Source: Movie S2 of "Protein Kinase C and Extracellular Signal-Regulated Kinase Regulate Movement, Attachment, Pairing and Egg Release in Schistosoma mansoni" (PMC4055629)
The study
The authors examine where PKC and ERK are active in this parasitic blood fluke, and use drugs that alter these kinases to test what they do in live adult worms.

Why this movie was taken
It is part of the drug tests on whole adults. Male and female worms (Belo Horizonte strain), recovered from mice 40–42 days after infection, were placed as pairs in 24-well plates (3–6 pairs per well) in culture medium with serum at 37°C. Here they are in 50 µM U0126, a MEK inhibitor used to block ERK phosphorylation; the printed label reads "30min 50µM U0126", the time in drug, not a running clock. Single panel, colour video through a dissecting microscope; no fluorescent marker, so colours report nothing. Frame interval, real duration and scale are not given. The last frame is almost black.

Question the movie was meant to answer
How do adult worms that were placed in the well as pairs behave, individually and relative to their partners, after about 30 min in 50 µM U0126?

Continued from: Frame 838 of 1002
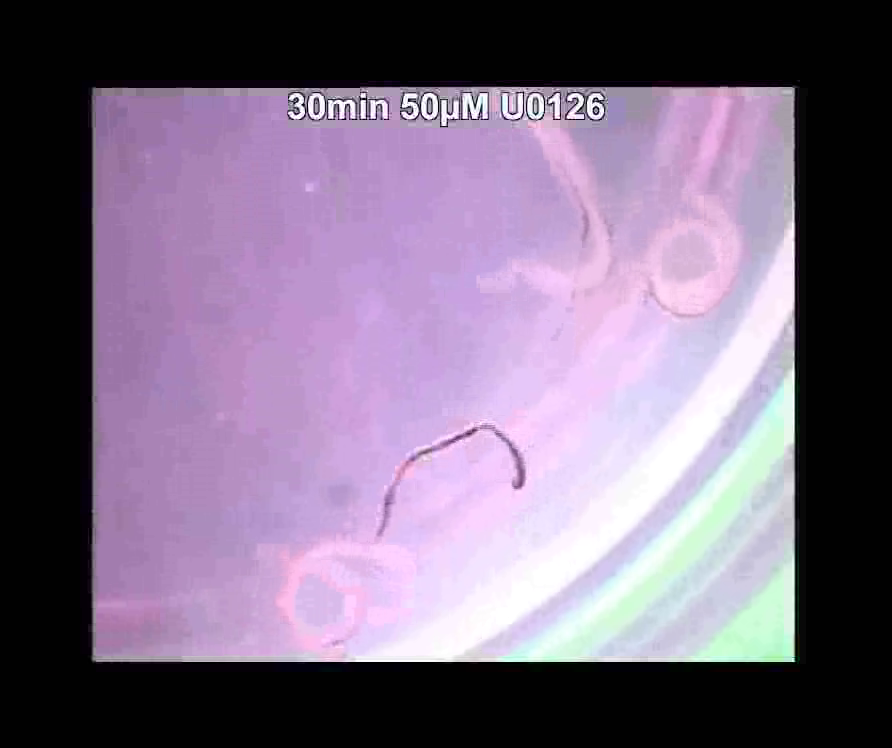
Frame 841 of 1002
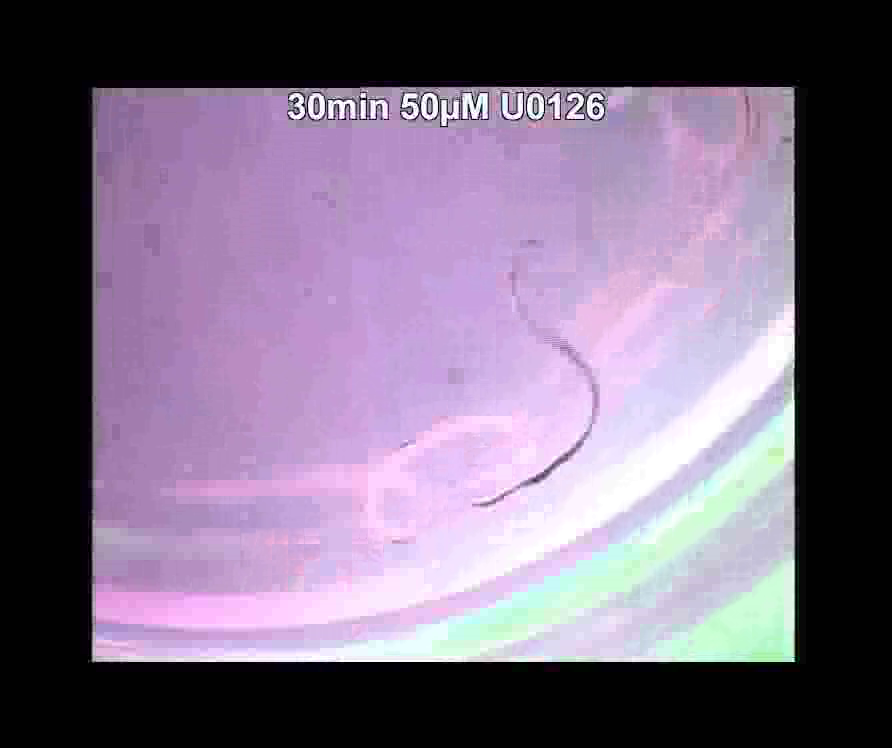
The first female has gone from an arch to a long S, with one end reaching well away from her mate, so her longitudinal muscle is still contracting on alternate sides in U0126. She barely moves at first, her arch flattening slightly, and then the new posture appears in a single step as the field shifts along the well wall. Part of the recording was probably skipped here or the plate moved, so neither the speed of this bend nor the path she took can be read. Her far end is now thin and faint and her darker stretch lies nearer the male, which favours my original head-and-tail assignment; the blunt hook was probably a folded front end.

Her mate has opened his coil into an elongated loop. Her near end lies along its wall side, apparently outside it, so the embrace has not re-formed, though blocking could hide slight contact.

The neighbouring worm is mostly out of view and the second couple cannot be made out, so their pairing cannot be judged.

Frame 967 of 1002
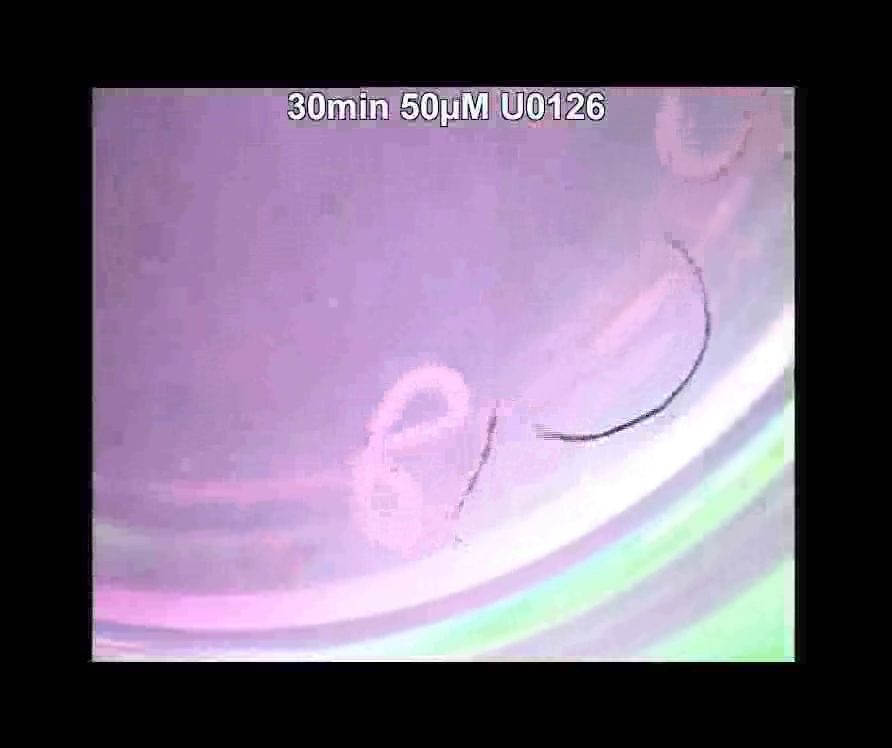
The first female keeps sending bends along her body without settling into her mate's canal, so motility and pairing still look uncoupled in U0126. From her long S she stretches almost straight, then kinks sharply near the well wall. Her front folds back into a hook, reopens and sweeps out as a broad arc along the wall. Longitudinal muscle contracting on alternate sides probably drives this.

Her tail crosses his edge and overlaps him more than once, then ends up alongside with a visible gap. Just before the end, a single unbroken line runs from her tail over a crest and out along the wall. The two dark pieces left in the last frame are therefore one sharply bent female, their join lost to image blocking.

The male contracts just as actively: his upper end opens to a hook, closes to a ring, tightens, then becomes one of two loops and shifts over the stationary speck. His lower end stays nearer the wall, perhaps held by a sucker. His loops form beside her, so his coiling still does not secure her.

The neighbouring worm returns to partial view as an open curve, its dark marginal line persisting.

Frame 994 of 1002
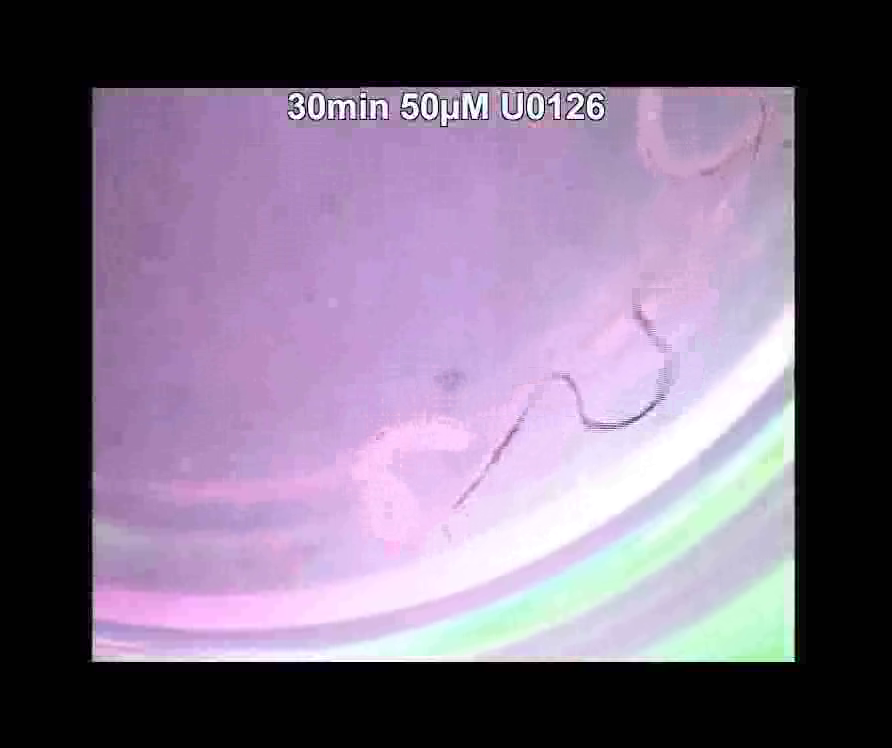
The first female gathers her outstretched body into tight bends, again without entering her mate's canal. Her broad arc along the well wall slides slightly outward and holds, then quickly collapses: her front end draws back from the neighbouring worm while a crest and trough deepen in her midbody. Local longitudinal contraction on alternating sides probably drives this, since the bends form far from the male. Her dark line breaks at the crest and twice joins again, so the gaps are image loss and not changes in her gut.

Her tail straightens beside the male with a visible gap. His upper ring shrinks, moves off the stationary speck and springs open into a hook reaching toward her, while his lower end stays near the wall. The hook does not visibly enclose her, so both partners remain active in U0126 but unembraced. The neighbouring worm widens its curve, its dark marginal line still in place.

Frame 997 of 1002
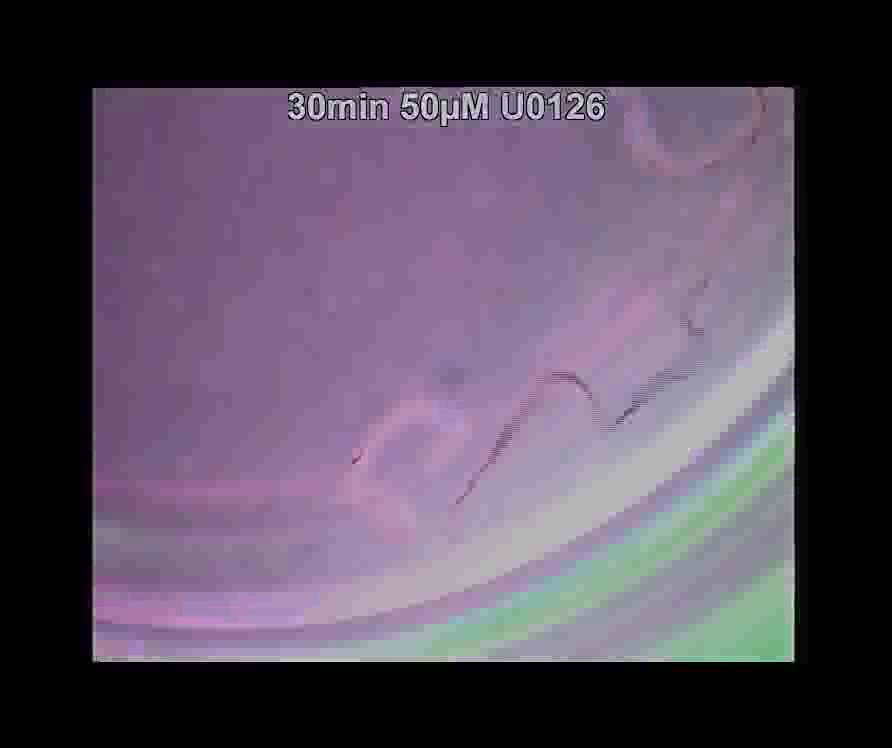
The first female bends her front half and back half independently, so her motor control in U0126 is still regional rather than a whole-body twitch. Her tail and the crest next to it hardly move, while the trough in her midbody first tightens from a rounded curve into a V. Her front then swings over toward the well wall in a single step, its thin end pointing to the neighbouring worm. Local longitudinal contraction probably drives the tightening. The swing coincides with abrupt dimming and coarse blocking, so skipped recording could exaggerate its speed, and the breaks in her dark line are image loss.

Her mate lifts his hook into a taller, rounder arch toward the stationary speck. Her tail still lies outside it across a gap. A small dark mark appears on his far edge, probably his gut or a fold, since her tail ends on the other side. The neighbouring worm shifts slightly, keeping its marginal dark line. The last two frames are almost identical, which is too brief to suggest stopped movement.

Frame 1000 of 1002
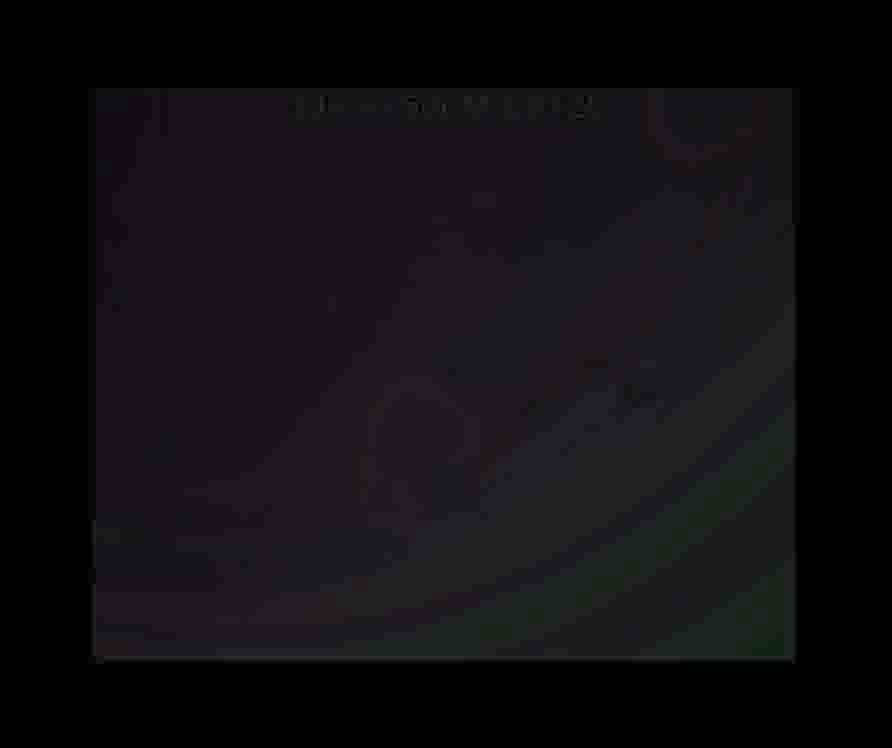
Both partners are still contracting when the view fades, and they come closer without visibly re-forming their embrace. The female's sharp midbody V opens into a shallow trough, leaving a smooth S as her front lies out along the well wall. Longitudinal muscle on the bent side probably relaxes while the opposite side shortens. Her dark line is briefly continuous again, so its breaks were image loss.

Her mate lifts and curls his arch into a rounder hook, and the gap to her tail narrows until the tail lies at his near edge. He may be reaching for her or only coiling by chance, and a grip cannot be seen. The faint mark on his far edge stays apart from her tail, consistent with gut or a fold.

The final darkness is the recording ending, so her disappearance and his apparently closed ring cannot be read as behaviour. The worms remain motile but loosely paired in U0126; without untreated couples, the drug's role stays open.

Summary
A paired male schistosome uses body-wall muscle, nerves and suckers to hold the slender female in his ventral groove. U0126 blocks MEK, and so ERK phosphorylation, but this movie does not measure ERK activity. At frame 4 one couple is already mostly out of embrace: the male is coiled, and nearly all of the female lies outside with her tail at his body. Until about 190 her tail rides on his reaching end and is carried with it, probably a last hold. Between about 280 and 410 it slips across his coil, lies briefly along the rim, and comes out as a hooked, free-looking tip. From 508 to 841 her bends reverse direction and she curls her front end (621) and loops her hind body (789), while he forms rings, sprawls and loops beside her. Around 967–997 a gap separates her tail from him; it narrows as the recording fades at 1000, without visible re-embrace. A second couple probably stays in partial contact, with brief, reversible extension of the presumed female. A third worm stays mostly coiled nearby. Frame intervals are unknown, and blocking, lighting changes and a field shift at 841 prevent rate measurements.

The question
The movie answers this in large part. Individually, the resolvable worms remain motile: the first male coils and opens, and his female bends strongly (frames 4, 130, 508, 841, 967). Relative to each other, that couple stays close, often touching or overlapping, but she is outside his canal and no full embrace re-forms (frames 4, 508, 841, 967–997). The movie begins after she has left the canal, so it misses the main separation, but it does show a steady tail contact becoming intermittent. The second couple appears more closely associated until it becomes unclear. In the study's untreated film, a couple at 1 h keeps the female enclosed except for a short end, and the male bends in an open curve. In its 50 µM U0126 film at 1 h, a female is wholly outside a tightly coiled male. That supports a drug effect on pairing, but these are single couples without counts, and nothing here shows that ERK inhibition specifically is the cause. Frames 703 and 1000 are too degraded to judge grip.

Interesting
1. The first male coils repeatedly beside his female without enclosing her (130, 508, 838–967), so clasping may need sensory or sucker coordination beyond muscle contraction. Persistent movement agrees with other work in which 20 µM U0126 for 1 h did not suppress basal worm movement and increased it in females (PMC10522684). The pattern is clear, the cause uncertain. Score groove closure and sucker attachment at high magnification in vehicle and drug, with phospho-ERK measured.

2. The first female bends regionally: her front swings while her tail stays nearly still (994–997), her curves reverse (691–700), and she makes local loops at either end (621, 789). Local motor circuits may remain functional. I am fairly confident of active bending, less of its origin, because pulling and skipped frames contribute. Track midline curvature in isolated females at a known frame rate, with and without drug.

3. Couples sharing the well differ: the first is loose, while the second's presumed female extends and returns alongside (130–382). Sensitivity or initial pairing strength may vary. Confidence is low, as the second couple is partly out of view and its female may be confused with gut. Film many couples before and after drug or vehicle, following each continuously.

